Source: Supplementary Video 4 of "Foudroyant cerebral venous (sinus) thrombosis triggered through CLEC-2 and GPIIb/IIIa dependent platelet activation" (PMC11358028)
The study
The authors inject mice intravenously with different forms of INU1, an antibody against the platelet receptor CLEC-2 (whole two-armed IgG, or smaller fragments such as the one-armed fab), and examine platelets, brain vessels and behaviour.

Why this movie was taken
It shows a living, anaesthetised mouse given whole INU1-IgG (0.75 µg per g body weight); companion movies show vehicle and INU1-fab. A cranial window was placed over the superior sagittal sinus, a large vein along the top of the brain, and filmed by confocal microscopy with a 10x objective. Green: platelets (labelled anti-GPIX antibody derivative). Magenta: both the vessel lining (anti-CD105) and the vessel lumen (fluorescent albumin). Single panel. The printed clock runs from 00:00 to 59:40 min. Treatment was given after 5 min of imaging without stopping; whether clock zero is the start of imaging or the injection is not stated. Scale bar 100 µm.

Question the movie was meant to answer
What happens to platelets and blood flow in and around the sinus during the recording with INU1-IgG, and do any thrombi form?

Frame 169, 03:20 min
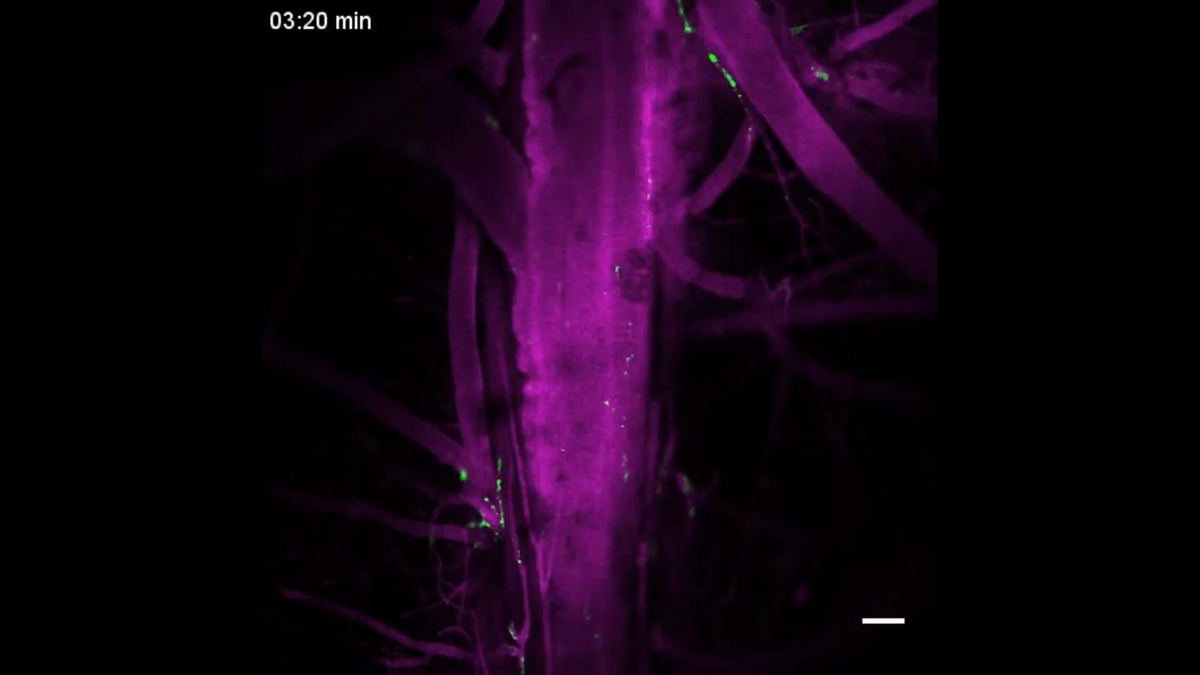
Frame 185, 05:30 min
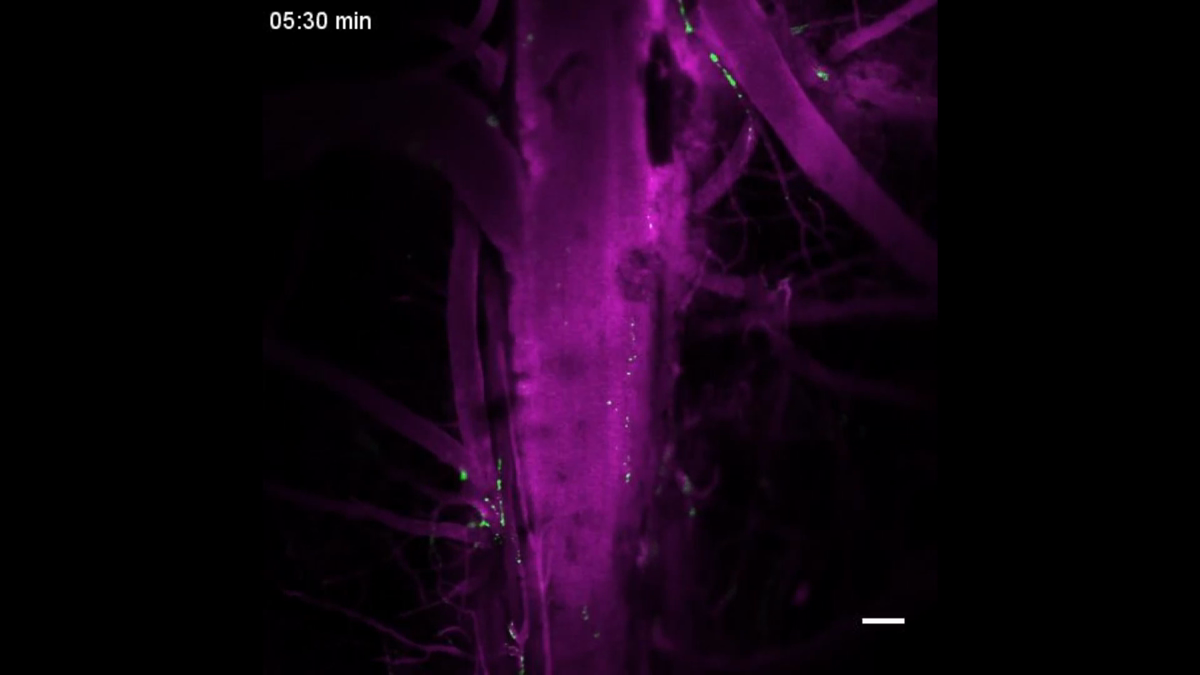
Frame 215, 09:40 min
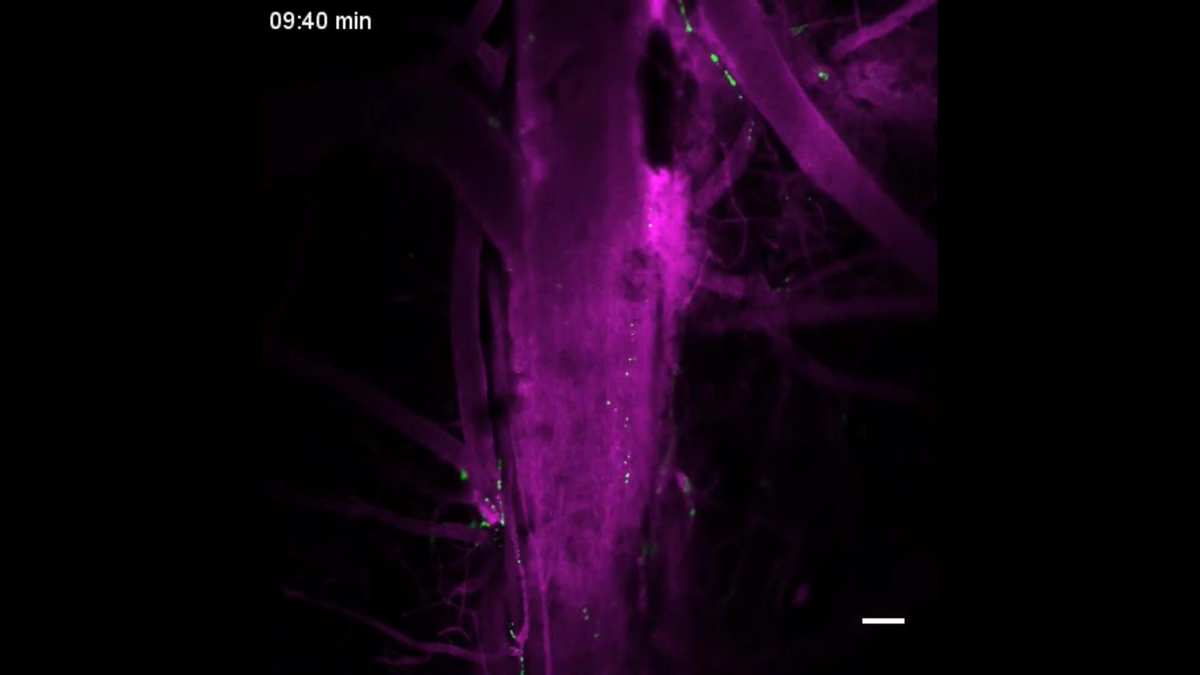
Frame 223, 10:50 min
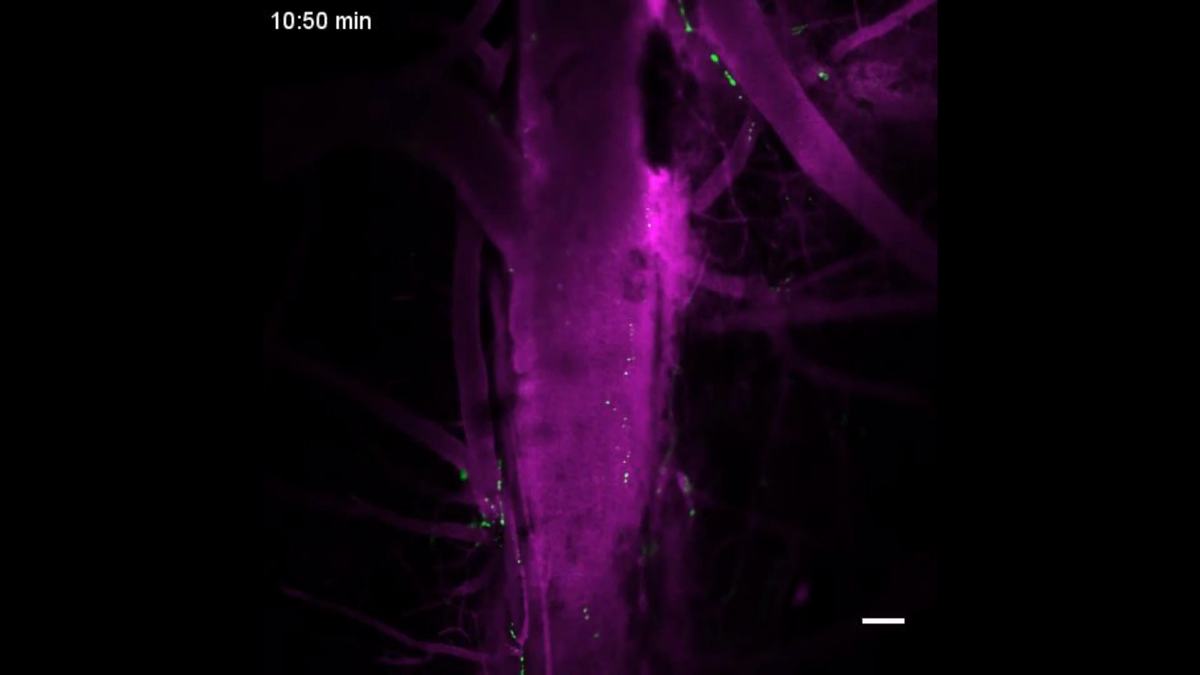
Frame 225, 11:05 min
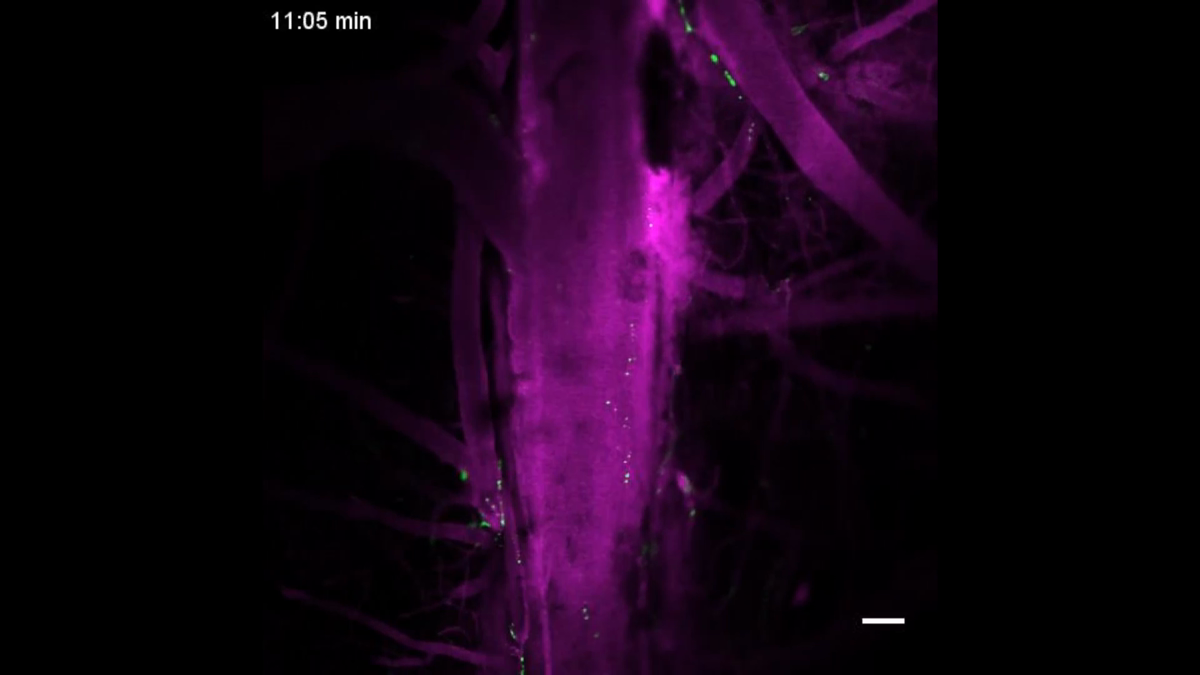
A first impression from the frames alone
A sharp-edged dark void opens next to a brightening albumin patch within minutes of platelet loss. Seen: free-platelet signal is near background by about 02:45. At 04:35 a void without albumin or platelet label opens, reaches nearly 300 µm within a minute and remains to the end. A very bright albumin patch builds directly at its lower edge and levels off near 09:00. Inference: a small bleed or dissection in the dura or sinus wall could separate into a packed-red-cell region that excludes albumin and blocks light, with plasma beside it. Established: platelets help maintain vessel integrity, especially at injured or inflamed sites, so sudden depletion after window surgery could expose a weak spot. Gas, fluid under the window or tissue detachment would also give a dark pocket, and one animal cannot establish causation.

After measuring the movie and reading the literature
Dark pocket opens beside brain sinus, cause unknown
In one mouse, about four and a half minutes after the antibody injection, a sharp dark pocket opened beside the large brain vein inside an already growing pool of albumin; it does not look like fresh blood and may be a surgical-window event, but no available recording can show what it contains or whether platelet loss caused it.

What cannot be known comes first. The movie has no red-cell label, reflection image, z-stack or later histology, so neither the content nor the cause of the dark pocket can be tested. It is one event in one INU1-IgG animal, absent in 2 of 2 companion movies.

The event itself is clear. Circulating platelets are nearly gone by 02:47. Between frames 177 and 178 a black pocket appears just outside the right edge of the sinus, reaching 298 µm by frame 184. The crossing vein neither moves nor blurs, so this is not a stage or focus jump.

The reader's order of events needs correcting. Albumin was already gathering beside the sinus from the first minutes: the patch rose from 0.58 to 1.29 times the lumen before the pocket opened. The pocket opened inside that bright band.

Fresh blood is an unlikely filling. Blood in this mouse carries fluorescent albumin and reads about 65-80 in the nearby lumen, yet pixels at the onset site drop from 171-177 to 20-26 in one frame, without pausing at blood brightness. Over the next 53 minutes the edge against the bright pool widens only from 33 to 38 µm, and no label builds up inside, although the pool extends some 720 µm along the wall. That favours gas, sealed unlabelled fluid or some immobile content. The window was made by removing bone over the sinus and gluing a coverslip over a saline drop, so a preparation event is my best guess, at about 55%. A dense haematoma (about 22%) and tissue detachment (about 13%) remain open.

Some evidence goes against me. Neighbouring tissue moved outward 20 µm during opening, but 8-12 µm in comparable intervals before and after, and the flow method gave a false shift in the lumen elsewhere. Displacement therefore supports expansion only weakly. Neither companion, prepared the same way, shows a pocket. The patch brightened faster after platelets fell, and early brightening beside the sinus is far larger than in either companion. This is compatible with platelets protecting a damaged vessel edge, known from inflamed lung, but filling began while platelets were still falling, and one animal per arm cannot show cause.

The source paper prints the pocket in Fig. 2c at '5 min' and '30 min' without comment, and its text reports only platelet loss without thrombosis or flow change. Fig. 1d and Extended Data Fig. 2b confirm the platelet loss in other mice. What is left as new is the description, not a mechanism. Looking at the other three INU1-IgG recordings would be the quickest test.

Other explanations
Red-cell-rich haematoma or dissection with separated plasma (about 22%). For: pool reaches 2.5-2.9 times the lumen as cell-free plasma could; blood absorbs the excitation light; slow later growth. Against: near-black within one or two frames, no label entering over an hour. A dense clot with immobile plasma is not excluded.
Shadow of an absorbing layer above focus (about 8%). For: edges 20-30 µm soft. Against: rapid near-total blackness, fixed boundary.
Tissue tear, recoil or detachment out of the focal plane (about 13%). For: outward movement and swelling precede opening. Against: the gap should fill with labelled plasma.
Focus jump, drift, bleaching or display fault (about 2%): registration and sharpness are stable.
Platelet loss as cause: not shown. For: patch rise about 6 units/min before 1.4 min and about 15/min after; pixels brightening by more than 0.7 log2 early were 34,367 here, 3,260 vehicle, 537 fab. Against: 1 animal per arm, filling began while platelets were still falling, anatomy and display differ, window injury explains it equally.

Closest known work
Nearest: PMC11358028 (source, opened), which shows this very event in Fig. 2c without describing it. Left as new: only the description, timing and measurements.
PMC7252636 (opened): platelet-depleted mice bleed and leak albumin into inflamed lung, reversed by transfusion. Same principle (platelets guard injured or inflamed vessels); differs in organ, inflammatory trigger, time (about 24 h) and direct haemoglobin measurement.
PMC3074458 (opened, passages): closed cranial window with fluorescent albumin to measure leakage; no void mentioned there.
PMC12627478 (opened, passages): dural dextran leakage over 12.8 min, plus reflection and labelled red cells, the controls missing here.
PMC5556134 (abstract in search only): dural plexus leakage as a debated bleeding source.
Ten searches found no report of a dark pocket opening beside the sinus after anti-CLEC-2; absence from these searches is weak evidence.

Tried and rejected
Focus jump or drift as cause: rejected. Pre-existing dark cleft merely revealed: rejected; onset site averaged 167 just before. Platelet thrombus: rejected; green in the void falls to about 1. Patch made only by label squeezed from the void: rejected as sole cause; it rose for 4 min beforehand. Clock zero as start of imaging: unlikely. Saturation: 10% or fewer of patch pixels. My own earlier claim that displacement is specific to the opening: weakened; flow recovers a synthetic 20 µm shift correctly (20.0-20.1) but finds 8-12 µm rim movement before and after, and a false lumen shift when brightness changes. Large late growth of the void: weakened; about twofold when scaled to lumen brightness.

